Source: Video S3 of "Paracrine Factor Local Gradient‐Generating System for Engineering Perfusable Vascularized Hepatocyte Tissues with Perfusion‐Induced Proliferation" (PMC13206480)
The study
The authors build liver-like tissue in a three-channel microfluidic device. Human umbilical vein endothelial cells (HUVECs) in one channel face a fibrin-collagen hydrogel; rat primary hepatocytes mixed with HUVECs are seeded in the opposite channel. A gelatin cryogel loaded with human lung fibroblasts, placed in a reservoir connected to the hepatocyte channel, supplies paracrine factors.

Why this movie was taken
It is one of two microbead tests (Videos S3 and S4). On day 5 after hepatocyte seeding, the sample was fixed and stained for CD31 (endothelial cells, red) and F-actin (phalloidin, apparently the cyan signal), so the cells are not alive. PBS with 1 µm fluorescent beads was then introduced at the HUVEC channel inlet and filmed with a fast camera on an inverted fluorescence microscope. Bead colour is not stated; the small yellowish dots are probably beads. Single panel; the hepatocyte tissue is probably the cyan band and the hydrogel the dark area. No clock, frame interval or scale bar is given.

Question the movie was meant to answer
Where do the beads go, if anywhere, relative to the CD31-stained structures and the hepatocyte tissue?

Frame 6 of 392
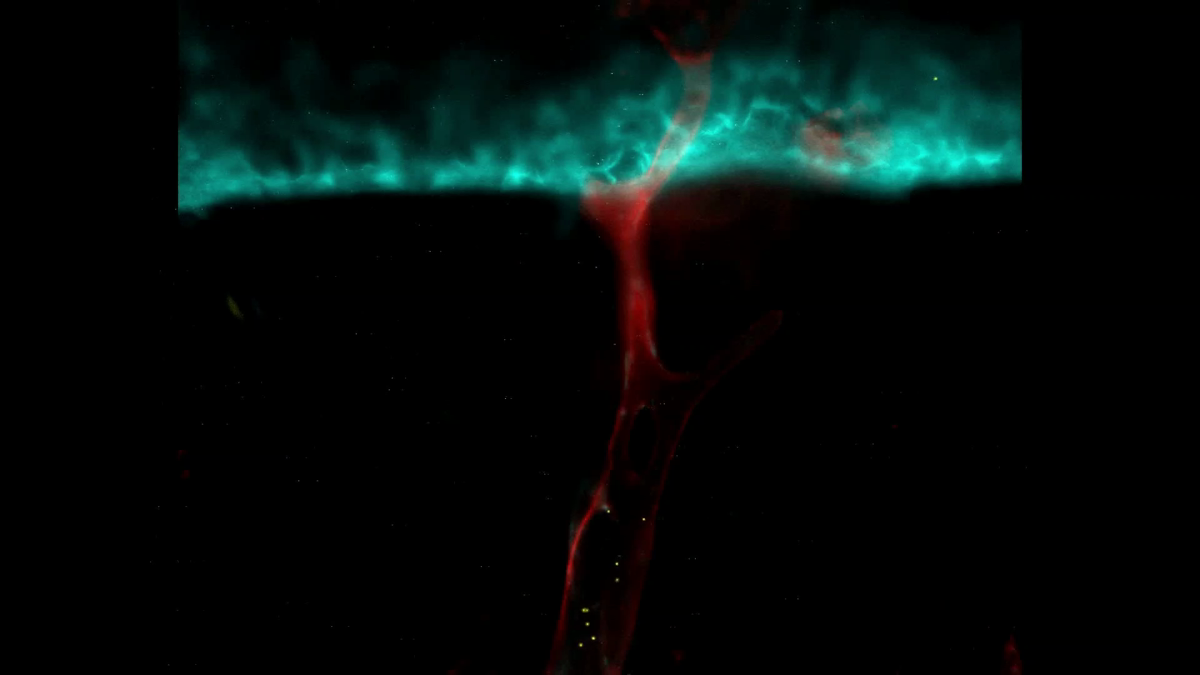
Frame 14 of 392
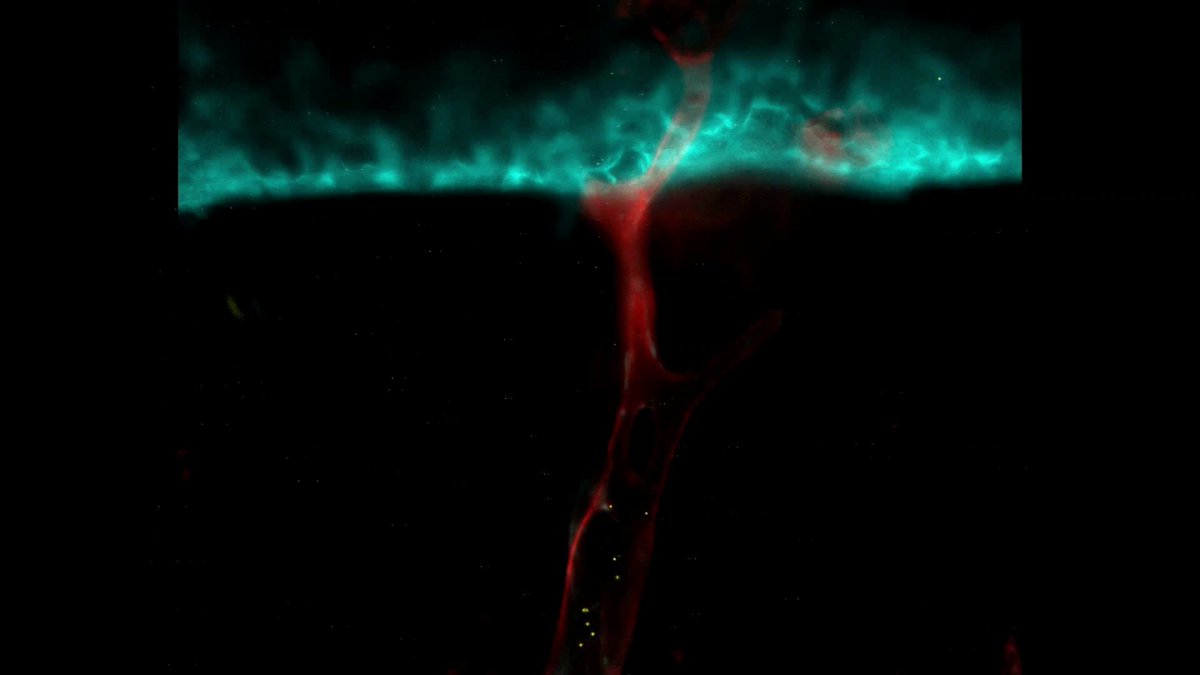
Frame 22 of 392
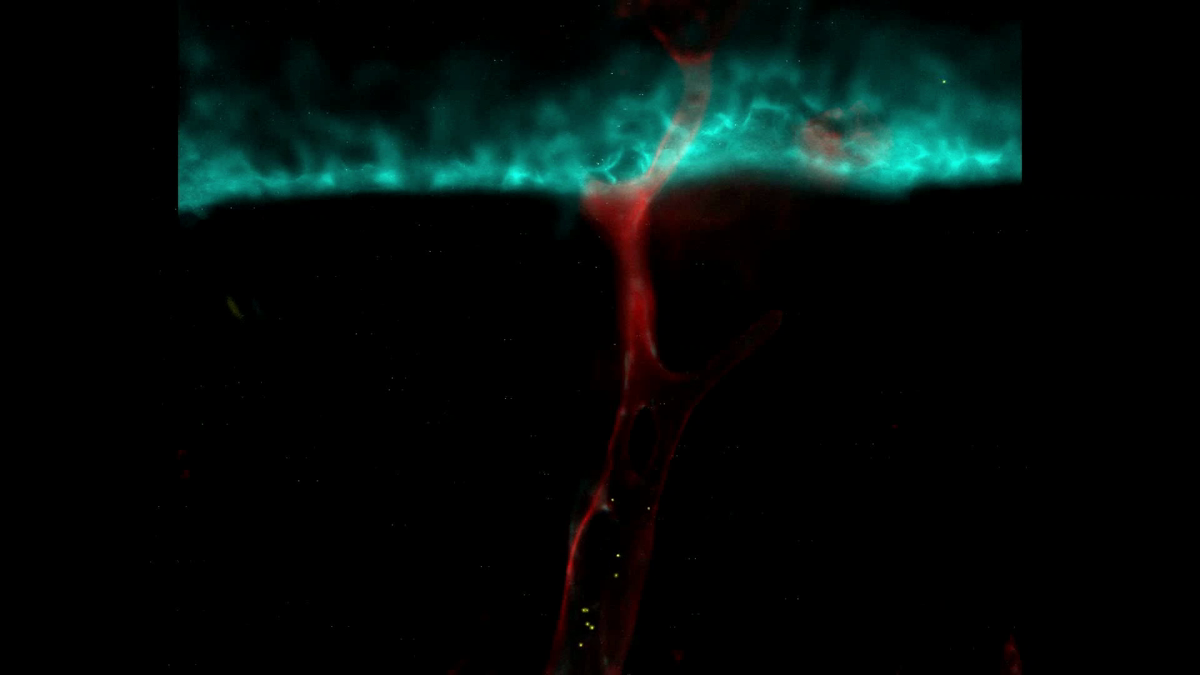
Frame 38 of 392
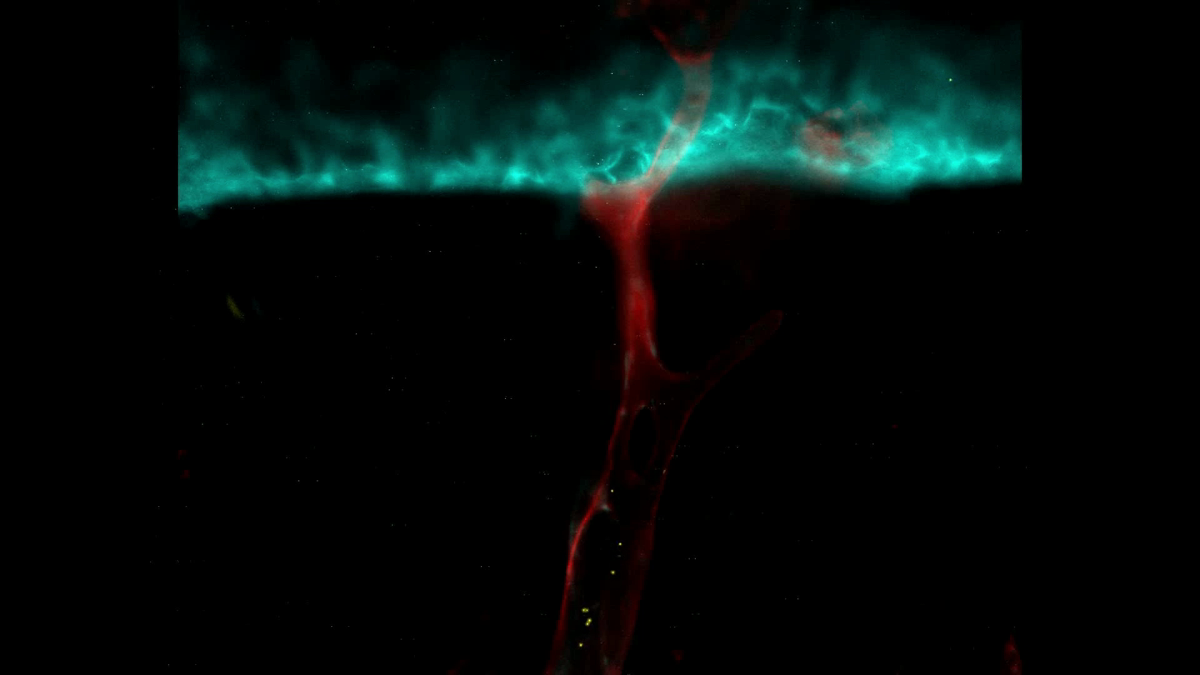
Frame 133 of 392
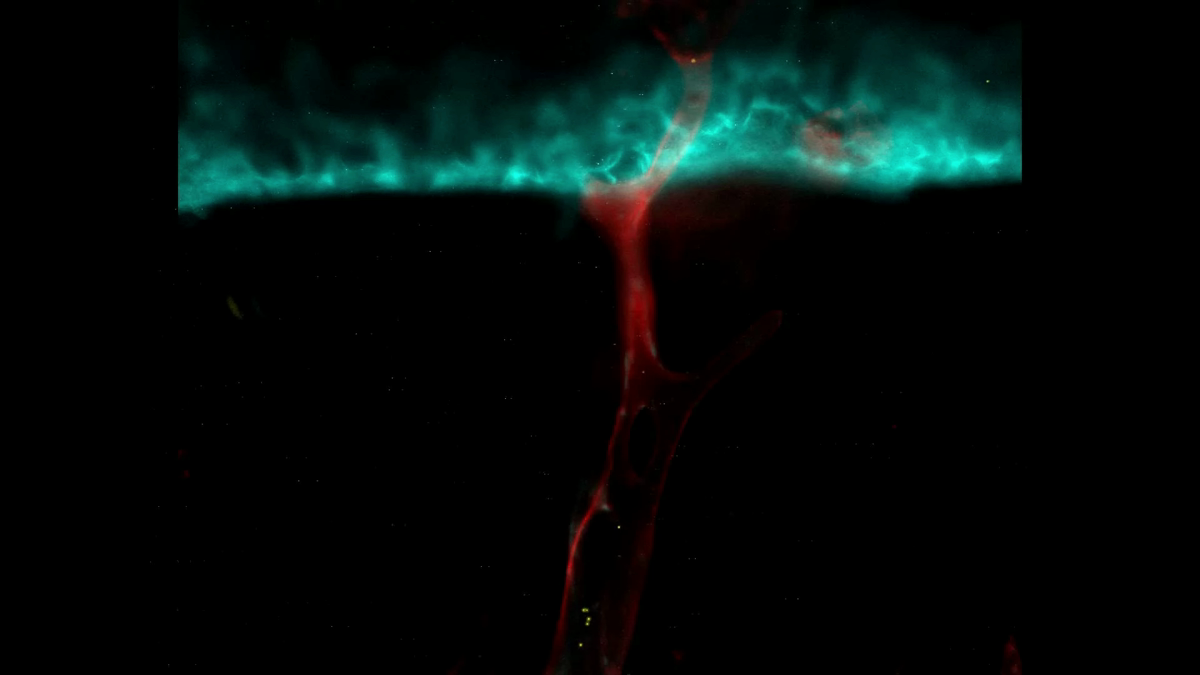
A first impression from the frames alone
Beads pass through a CD31-lined vessel across the gel-tissue border into the hepatocyte region. Seen (partly from earlier notes): beads move from the wide segment through both limbs and the trunk, cross the border and emerge beyond the far end of the tissue segment. Several beads take the same route and none convincingly enters the gel. Inference: one continuous open lumen joins the gel vessel to the tissue segment. It carries 1 µm particles, which matters because CD31 outlines alone cannot prove perfusion. Bead identities are interrupted in the trunk for the first two beads.

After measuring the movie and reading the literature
Beads flow through a microvessel crossing engineered liver tissue
In one filmed sample, four of four tracked beads went up a single stained microvessel, across the gel edge into the liver-like tissue, and a bead appeared at its far end moments later, which is the result the authors made the movie to show.

What could not be shown comes first. No bead is followed without a break through the brightest tissue (0 of 4), depth is invisible in this widefield movie, and it is one vessel in one fixed sample. Video S4 did not supply a second crossing: beads fan out on the tissue side from the inner end of its vessel, but none could be found moving inside it.

Within those limits the first reader's observation holds. Removing the still background leaves one tree of bead paths: a wide segment, two limbs around an island, a trunk, a flare and the tissue segment. One bead takes the left limb, two take the right, and the fourth is lost there. Four of four beads seen crossing the border are followed 3 to 16 frames later by a bead at the same far end. Sliding the two sets of times against each other does not reproduce that match beyond 16 frames, though four events is few. A kymograph follows the first bead to within about 65 pixels of the far end, two frames before one appears there.

In the gel, 812 of 826 moving points fall inside the vessel outline, which I drew after seeing the tracks. An automatic mask that missed the faint right wall held only 48%. One dim, unidentified object creeps outside the outline at lower left, so 'none enters the gel' should read 'none of the tracked perfused beads'.

One open lumen remains the best reading, at about 0.88. Beads speed up in the tissue segment, then slow about twentyfold and spread beyond its end. I infer that the vessel empties there into the hepatocyte channel. Beads are carried through the tissue; delivery to hepatocytes is untested.

The finding is not new. The authors made the movie 'to verify luminal continuity and perfusion', report bead perfusion through the tissue and show what appears to be this field in Fig 7A. Fig 5B sections a penetrating vessel, and the graphical abstract draws flow up a vessel and out beyond the tissue. Outside this paper, beads through joined networks on a chip (PMC10873332) and dextran through hepatocyte spheroids (PMC9519670) were already in print. What is left is a count, a speed profile and a caution about the word 'into'. It is an ordinary, correctly seen result that deserves a low score.

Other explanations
1. Beads run in a fluid layer over or under the vessel: about 0.07. For: widefield, no depth; Fig 5B shows a vessel near one face of the tissue; beads do travel over the tissue after exit, in S3 and in the S4 fan. Against: limb split, bends and common narrow path follow the CD31 walls; speed rises at the narrow tissue segment.
2. A gap or crack along the vessel at the border in this fixed sample: about 0.04. For: the tissue segment is never crossed frame by frame. Against: 4 of 4 use one narrow path and reach the same end.
3. Chance matching or compression artefact: about 0.01. For: stationary codec ghosts exist; the first bead's stationary spot fades about when bead 2 arrives, so those two identities may be swapped. Against: timing test.

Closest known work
Nearest: PMC13206480 (source, opened): same movie, same conclusion; nothing of substance is left as new beyond bead counts and speeds.
PMC10873332 (opened, bead passages): 1 µm beads traced through HUVEC networks joined to vascularised spheroids on a chip; same test; mesenchymal spheroids, not hepatocytes; already relates bead speed inversely to cross-section.
PMC9519670 (opened, passages): dextran through a microvascular bed and hepatocyte spheroid into the opposite channel; hepatic through-flow is the same; tracer and layout differ.
PMC10697721 (title and part of abstract only): perfusable channels in liver-on-chip.

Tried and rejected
Automatic CD31 mask: missed the faint right wall, held only 48% of points. First linking script ran out of memory. Lower detection threshold and a kymograph to bridge the tissue gap: extended beads 1 and 4 but bridged none of 4. Two searches for moving beads inside the S4 vessel: none found, while the second search did detect beads at y 300-320, so bright tissue or depth may hide them. Whether the bead held at (693,60) was released or replaced by bead 2: unresolved. Absolute speed and flow conservation: not pressed, as scale, frame interval and lumen width are uncertain.

